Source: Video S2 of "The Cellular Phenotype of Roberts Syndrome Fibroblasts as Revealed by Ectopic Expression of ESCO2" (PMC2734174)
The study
The authors take SV40-immortalized skin fibroblasts from a Roberts syndrome patient (VU1199-F SV40), which lack functional ESCO2, an acetyltransferase involved in sister chromatid cohesion. They stably add back tagged ESCO2 and compare the cells with the uncorrected line, looking at cohesion, ESCO2 protein and responses to DNA-damaging agents.

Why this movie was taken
To follow tagged ESCO2 in single living cells. The cells stably express GFP-ESCO2 from a CMV promoter and are treated with 1 mM hydroxyurea, a replication inhibitor used to arrest cells in S phase; a companion movie shows untreated cells. Single panel, greyscale fluorescence: brightness reports GFP-ESCO2. There is no separate DNA or cell-cycle marker. Time-lapse fluorescence microscopy, 40X objective, 37°C. The printed clock is hours:minutes, from 00:00 to 20:48. Frame interval and scale are not stated, nor is the time of drug addition relative to the clock.

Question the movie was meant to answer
How do the level and location of GFP-ESCO2 in individual cells behave over time under hydroxyurea?

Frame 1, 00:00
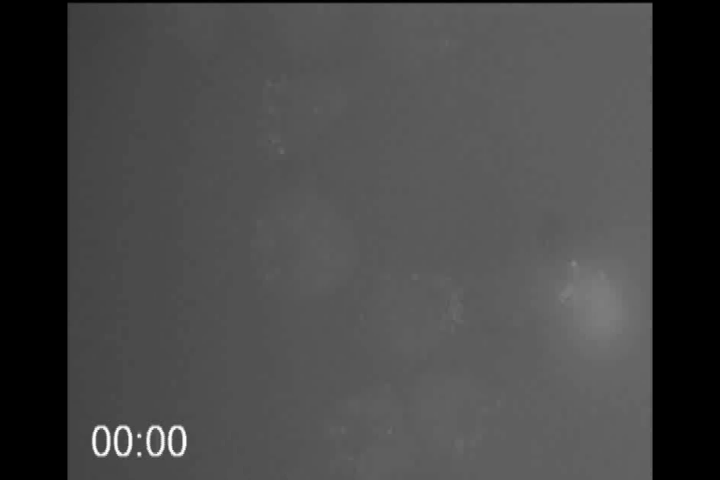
These are Roberts syndrome fibroblasts given back the enzyme they lack. ESCO2 is a nuclear acetyltransferase that, in other work, modifies the cohesin subunit SMC3 during DNA replication, locking cohesin rings around the two new sister chromatids so that they stay paired until mitosis. ESCO2 is low in G1, where APC-Cdh1 targets it for destruction, and rises as cells enter S phase. Reports disagree on what follows: some find it destroyed after replication, while GFP-ESCO2 in HeLa cells stays stable through S and G2 and drops only at division (PMC9884251). Here a CMV promoter drives the GFP fusion largely independently of the cell cycle, so cell-to-cell swings in brightness would point more to changes in protein stability than to transcription. Hydroxyurea starves replication forks of deoxynucleotides by inhibiting ribonucleotide reductase; the test is whether cells that enter S phase and stall there accumulate GFP-ESCO2, keep it, and hold it in the nucleus.

At the start, most cells contain very little GFP-ESCO2: their nuclei are at best faint rounded areas barely above background. One cell stands out with a diffuse, rounded, probably nuclear signal, though blur prevents a firm assignment. It may already be in S phase or beyond, but without a cycle marker that is a guess, as is placing the dim cells in G1. The small grains clustered beside several nuclei are probably autofluorescent lysosomes or other vesicles rather than ESCO2 on chromatin.

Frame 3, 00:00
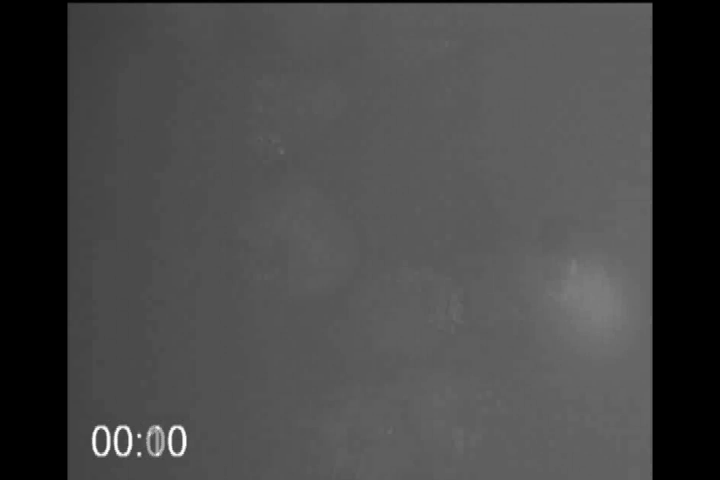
GFP-ESCO2 has not measurably changed in any cell. The one expressing cell keeps its diffuse, rounded signal, and its neighbours remain barely above background. The tens digit of the clock is only just turning over, so probably no more than about ten minutes have passed. That is too short to expect much build-up of a newly stabilised protein, and the steadiness says nothing yet about whether hydroxyurea preserves ESCO2.

The grains beside the dim nuclei look fainter and less sharply clustered, while the diffuse signal in the expressing cell persists. Vesicles moving or drifting out of focus could do this, which would fit the earlier guess that they are not ESCO2 on chromatin, but this frame seems to blend two time points, which would also soften small moving spots, so it is weak evidence.

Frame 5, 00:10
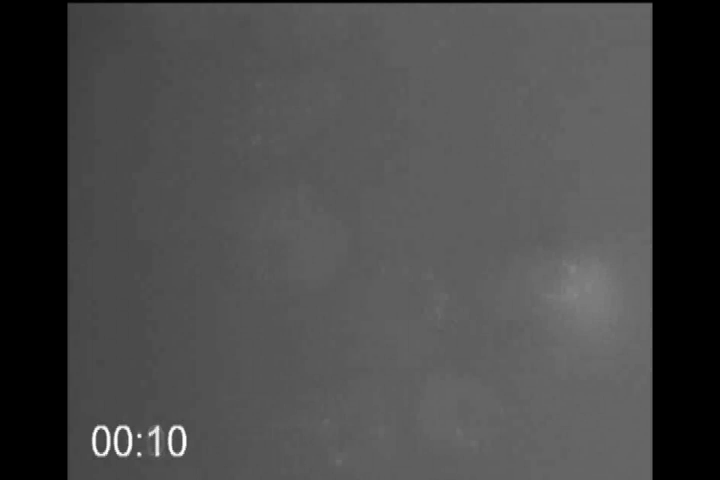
GFP-ESCO2 stays essentially level in every cell over these ten minutes. The one clearly expressing cell keeps its broad, diffuse signal, no dim cell has begun to accumulate the protein, and the slight softening of the bright cell's glow is within what a small focus change would produce. If the CMV promoter keeps making the fusion at a similar rate in all these cells, the dim ones are probably still destroying it about as fast as they make it, though low expression from the transgene would look the same. Either way, the interval is too short to judge the response to hydroxyurea.

The grains have rearranged. They now sit in different positions beside the dim nuclei, and a few stand out along one side of the expressing cell's glow. Such movement within minutes fits vesicles carried through the cytoplasm and strengthens the view that they are not ESCO2 on chromatin, although focus drift could contribute. One dim nucleus near the bright cell is now easier to outline, probably also through focus rather than new protein.

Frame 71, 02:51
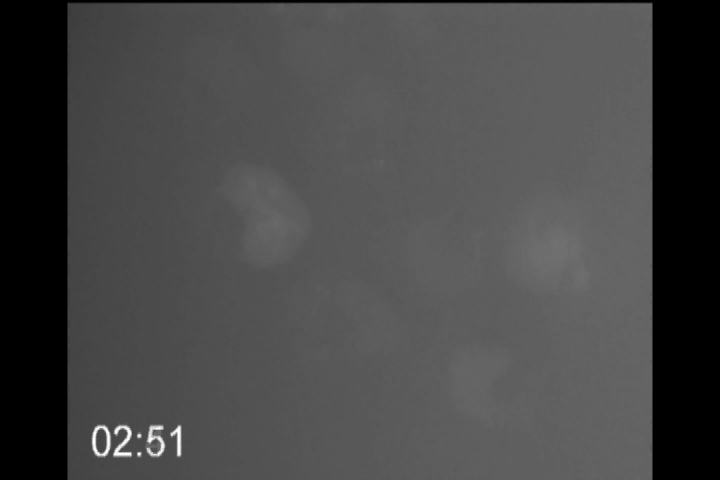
One of the previously dim cells is now accumulating GFP-ESCO2 in its nucleus. The signal roughly doubles over more than two hours, until a sharp-edged, kidney-shaped nucleus stands out from the cytoplasm. Its neighbours brighten far less, so a focus change across the field cannot fully explain the rise. With the CMV promoter driving steady synthesis, the cell has probably stopped destroying the protein so quickly, as expected if it has entered S phase and is stalling there. Without a cycle marker or untreated cells in this movie, that remains a guess. The uneven patches within the nucleus may reflect chromatin or nuclear folds.

The initially brighter cell loses about a third of its peak signal within the first hour, as it shifts toward its neighbours, and then holds nearly steady with a blurred glow. Steady bleaching would have kept dimming it, so defocus or a short burst of protein loss fits better. The lower neighbour's nucleus also becomes notched, with grains beside the notch for part of the interval. That fits vesicles clustered near the centrosome and, again, not ESCO2 on chromatin. Several nuclei shift position, so the cells are still moving.

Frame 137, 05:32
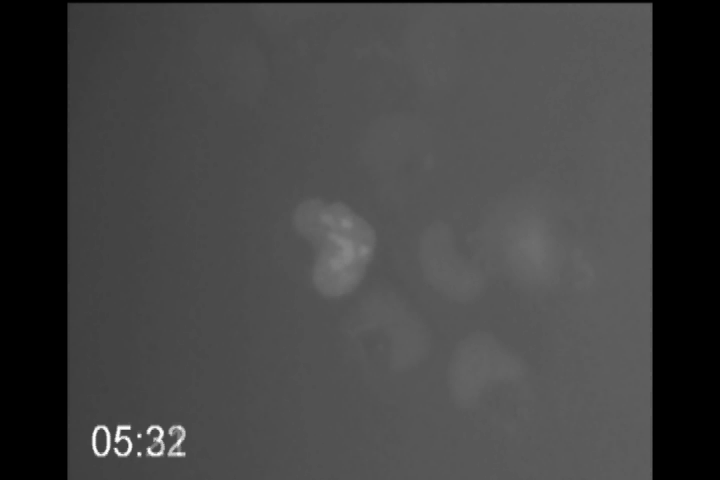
GFP-ESCO2 keeps building up in the kidney-shaped nucleus, to about two and a half times its earlier level, and three neighbours now show a smaller rise. Their nuclei emerge gradually as pale, indented shapes, while cells farther away stay near background. Synthesis is therefore probably outpacing destruction in several cells, at different times or rates, as expected if they reach S phase and stall there one by one. Sharper focus may exaggerate the gain, and differing transgene expression could contribute. No nucleus breaks down or divides, and the protein stays nuclear.

The brightest nucleus moves toward its neighbours and becomes more compact, but its total signal also nearly doubles, so concentration alone cannot explain the rise. Bright spots and a band become distinct within it by the middle of the interval, sharpen further and persist. They could be ESCO2-rich compartments such as nucleoli or dense chromatin, perhaps replication sites, but overlapping nuclear lobes would look similar. The initially bright cell remains blurred and no brighter, so its ESCO2 trend is still unclear.

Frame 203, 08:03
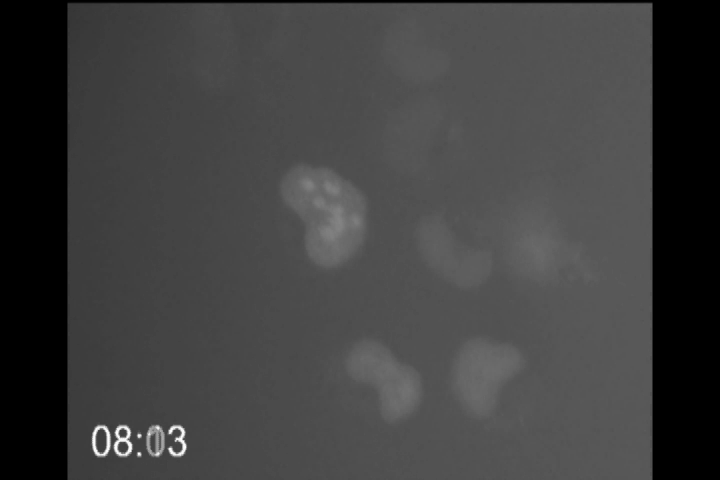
The rise in GFP-ESCO2 is now clearest in a second wave of cells. The cell just below the first gains signal steadily, about threefold, from a dim, indented nucleus to a sharply outlined, dumbbell-shaped one, while its right-hand neighbour doubles. The lower nucleus also narrows as it moves away, so compaction and better focus add to the apparent gain. Staggered accumulation still fits cells reaching S phase and stalling one by one, though this remains unproven.

The first cell now changes more slowly. Its nucleus spreads out again while its average brightness barely changes, so its total GFP-ESCO2 is still rising, by roughly a third; synthesis still exceeds loss. It does not divide. Its bright patches persist and resolve into several separate spots plus a broader patch, which makes overlapping nuclear lobes a less likely explanation. GFP-ESCO2 is probably concentrated in nuclear compartments such as nucleoli or dense chromatin; clustered replication sites remain possible. Among the later nuclei, the dumbbell-shaped one shows one faint brighter area in its lower lobe late in the interval, and its right-hand neighbour still looks nearly uniform.

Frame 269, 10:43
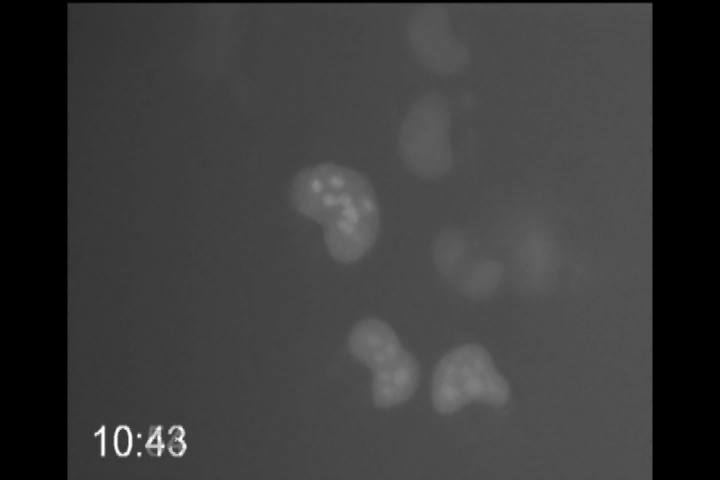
GFP-ESCO2 is now becoming concentrated in patches inside the second-wave nuclei. The two lower cells keep gaining protein, by about half in the dumbbell-shaped nucleus and nearly twofold in its right-hand neighbour. The dumbbell nucleus, which already had a faint bright area, develops several rounded ones, and the right-hand nucleus follows within about an hour. The enrichment is therefore shared and appears here after hours of accumulation. The first cell's patches have kept nearly the same arrangement while its nucleus moves and bends, so they probably mark stable compartments such as nucleoli or dense chromatin. Replication sites held in place by hydroxyurea remain possible, and sharper focus helps reveal the patches. The first cell's own level edges up to what looks like its peak.

A third wave is starting in the two upper cells, whose nuclei emerge gradually, the nearer one more strongly. The indented nucleus between the groups gains little and the blurred cell holds its level, so this is not a field-wide gain. No cell divides or loses its nuclear signal, consistent with an arrest that preserves ESCO2.

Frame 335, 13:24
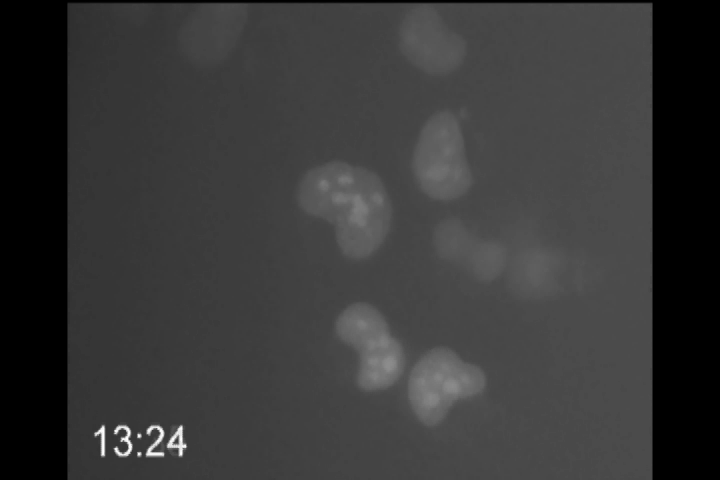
GFP-ESCO2 accumulation is spreading further, and the nearer upper cell now follows the same sequence as the lower pair. Its nucleus nearly doubles in signal and narrows, and patches appear inside it from about midway, so a fourth cell now shows the enrichment after its overall level has risen. That supports compartments, perhaps nucleoli, that become visible as ESCO2 grows abundant; sharper focus and compaction contribute. The far upper cell gains as well, and a nucleus at the far upper edge emerges slowly from background, probably another cell starting to retain the protein as it stalls in S phase.

The lower pair keep gaining, by about a quarter, and keep their patches; the rise is slower than before, so loss is probably beginning to catch up with synthesis. A fading background across the field hides part of this gain. The first cell dims by about a tenth while its spots keep their contrast and arrangement. Slow turnover, bleaching or reduced synthesis could explain that; there is no abrupt destruction of ESCO2. The indented nucleus between the groups stays dim, so the response remains uneven. No cell divides, and the signal stays nuclear where it can be resolved.

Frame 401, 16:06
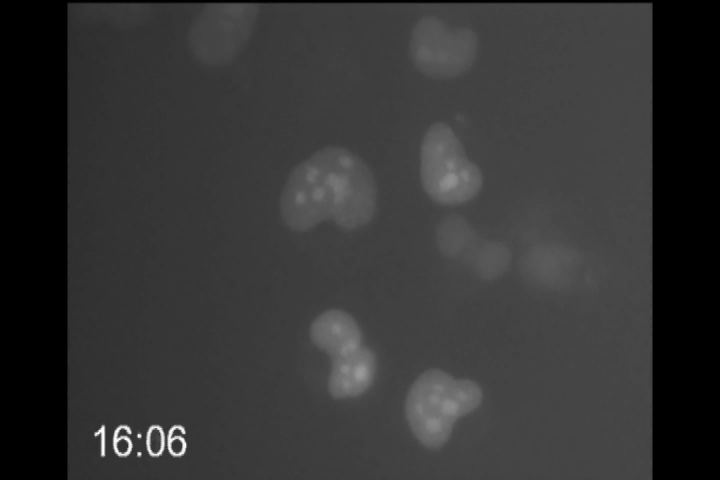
The nearer upper cell completes the sequence seen in the lower pair. Its faint patches of GFP-ESCO2 sharpen into one large bright body and several smaller ones, while its overall level still rises by about half, partly because the nucleus narrows. The far upper cell joins it: several small bodies become distinct early in the interval, at a much lower level of protein, so abundance alone does not decide when bodies appear. A handful of large bodies per nucleus fits nucleoli better than replication sites, which in other cells are usually small and numerous. GFP-ESCO2 also accumulates in the nucleoli of HeLa cells, possibly because of overexpression or the tag (PMC9884251). There is no nucleolar marker here, and sharper focus may contribute.

The first cell's nucleus turns by about half a right angle and carries its notch and spots round together. The bodies are therefore anchored in the nuclear interior, as nucleoli or dense chromatin would be, rather than drifting freely. Its level stays nearly steady.

The lower pair gain slowly, by roughly a tenth to a sixth, and keep their patches; both far upper cells rise by about a third, and the indented nucleus stays dim. No cell divides or abruptly loses ESCO2, so accumulation is slowing in the brighter cells while later ones catch up, as expected if hydroxyurea keeps these cells in S phase.

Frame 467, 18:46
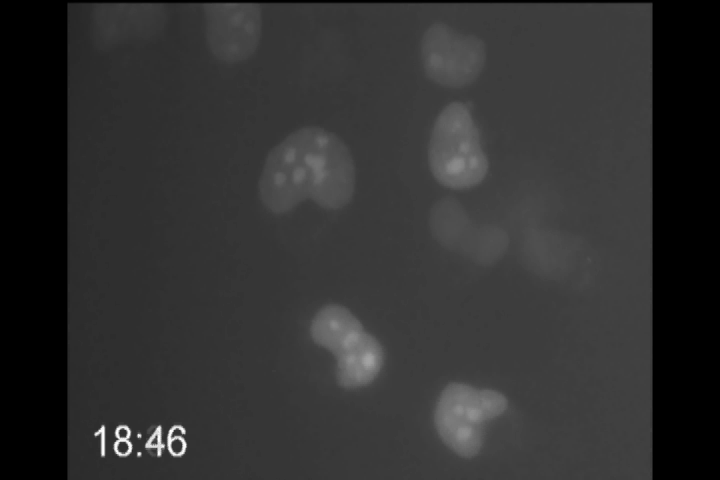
The cells now differ in how GFP-ESCO2 behaves. The nearer upper cell has reached a plateau and the first cell holds steady, while the lower pair still gain slowly, by about an eighth to a sixth. The dim nucleus at the far upper edge gains about a third and develops several spots about midway through the interval, and the far upper cell keeps its several small bodies with little overall gain. The enriched bodies therefore appear even in nuclei with modest levels: the protein probably partitions into nucleoli or similar compartments at low levels too, with focus helping decide when they can be resolved.

In the first cell, the diffuse nuclear signal does not fall once the fading background is allowed for, and the bodies keep their arrangement and stand out slightly more. Nothing here shows selective loss from the nucleoplasm; slightly sharper focus would be enough to explain the difference. The nuclei of the lower pair and the nearer upper cell drift and bend, and the indented nucleus stays dim. No cell divides or abruptly loses ESCO2, still consistent with a sustained S-phase arrest.

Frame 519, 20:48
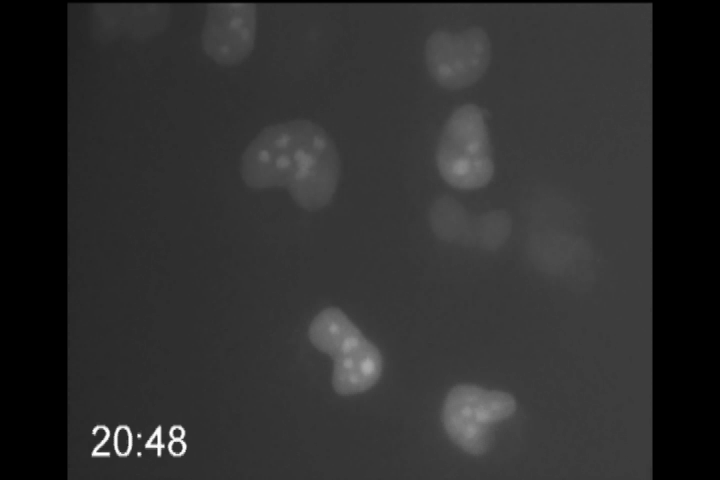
The cells end the movie still holding GFP-ESCO2. The nearer upper cell is on a plateau, the lower pair are still edging upward, and the nucleus at the far upper edge keeps rising. The first cell has lost only about a fifth of its signal in the ten hours since its peak. No cell divides or abruptly loses ESCO2 over the whole recording. Cells stalled in S phase should behave this way, because they never reach the division and G1 phase in which the protein is destroyed. The link remains an inference: in the companion movie, untreated cells also accumulate GFP-ESCO2 slowly, form the same large bodies and can hold them for more than ten hours, although some do divide and their daughters then dim.

The far upper cell keeps its several small bodies with little overall gain. In the first cell, the bodies keep their order as the nucleus turns part of the way back and its notch deforms, including a lobed central cluster that fits fused nucleoli. Overexpression from the CMV promoter or the GFP tag could favour such enrichment. The indented nucleus stays dim and shows no bodies while its two lobes shift around a thin bridge; with no visible chromosome condensation, this is probably nuclear reshaping rather than division.

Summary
ESCO2 acetylates cohesin during replication so that new sister chromatids stay paired. In other work it is destroyed in G1; whether it also falls after replication is disputed (PMC9884251). Here the CMV promoter should keep GFP-ESCO2 synthesis fairly constant, so its level probably depends mainly on how fast each cell destroys it. At 00:00 most nuclei are barely visible, apart from one blurred, brighter cell that loses about a third of its peak signal within the first hour and then holds. By 02:51 one kidney-shaped nucleus is accumulating the protein, and bright internal bodies appear in it by about 04:00; it peaks near 10:30 and has lost about a fifth by the end. The two lower cells follow, developing bodies between 08:03 and 10:43, and rise quickly to about 13:00 and then more slowly to the end. The nearer upper cell rises from about 09:00, shows sharp bodies by 16:06 and then levels off. Two upper nuclei are still gaining, with only modest signal. By 20:48 six nuclei contain bodies, while a two-lobed nucleus, after a small early rise, stays dim without them. No followed cell visibly divides or abruptly loses ESCO2. Staggered accumulation and retention fit cells entering S phase and stalling one by one, but the movie has no cycle marker to prove it. Improving focus exaggerates some gains, and a steadily fading background hides others.

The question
The movie partly answers it. GFP-ESCO2 rises gradually, at different times in different cells, and then persists for hours: the first cell rises from 00:10 to about 10:30, the lower pair throughout, fastest between about 05:30 and 13:00, and the nearer upper cell from about 09:00 to 16:06. All still hold the protein at 20:48. Where focus allows, it is nuclear throughout, at first mostly diffuse and later also enriched in bodies (08:03, 16:06, 20:48). The response is uneven, since one nucleus stays dim. The movie cannot show that hydroxyurea or S-phase arrest causes the accumulation, because it lacks a cycle marker and the drug-addition time. In the companion movie, untreated cells also accumulate GFP-ESCO2 over hours and form the same bodies, so neither needs the drug. One bright untreated cell divides at 11:12 and its daughters dim over the following hours; no treated cell does this, but other untreated cells also stay bright for many hours without dividing. Focus changes and possible bleaching also limit measurement of levels.

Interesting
GFP-ESCO2 gathers in a few large bodies per nucleus, which keep their arrangement as the first nucleus turns by about half a right angle. They are probably nucleoli: GFP-ESCO2 accumulates there in HeLa cells, where overexpression or the GFP tag was suggested as a cause (PMC9884251). ESCO2 might also act on ribosomal DNA or be stored there. I am confident of the enrichment, and that hydroxyurea is not required for it; moderately confident of nucleoli. Fibrillarin or nucleolin and EdU labelling, GFP alone, endogenous ESCO2 staining and FRAP would test this.

The two-lobed nucleus stays dim beside cells that accumulate ESCO2. It may be outside S phase, destroying the protein, or expressing little transgene. Its early rise that stops at a low level favours low expression or partial retention, but the cause is uncertain. A live PCNA or FUCCI reporter, a proteasome inhibitor and single-cell transcript measurement would separate these.

Most nuclei are notched or lobed and keep deforming. In the companion movie many later interphase nuclei are rounder, though some just after division are lobed too. This could reflect SV40 transformation, earlier chromosome missegregation, replication stress or cytoskeletal pressure. The shapes are clear; any link to Roberts syndrome or the drug is a guess. Comparing corrected, uncorrected and normal SV40 fibroblasts with and without hydroxyurea for lamins and DNA content, and perturbing the cytoskeleton, would help.

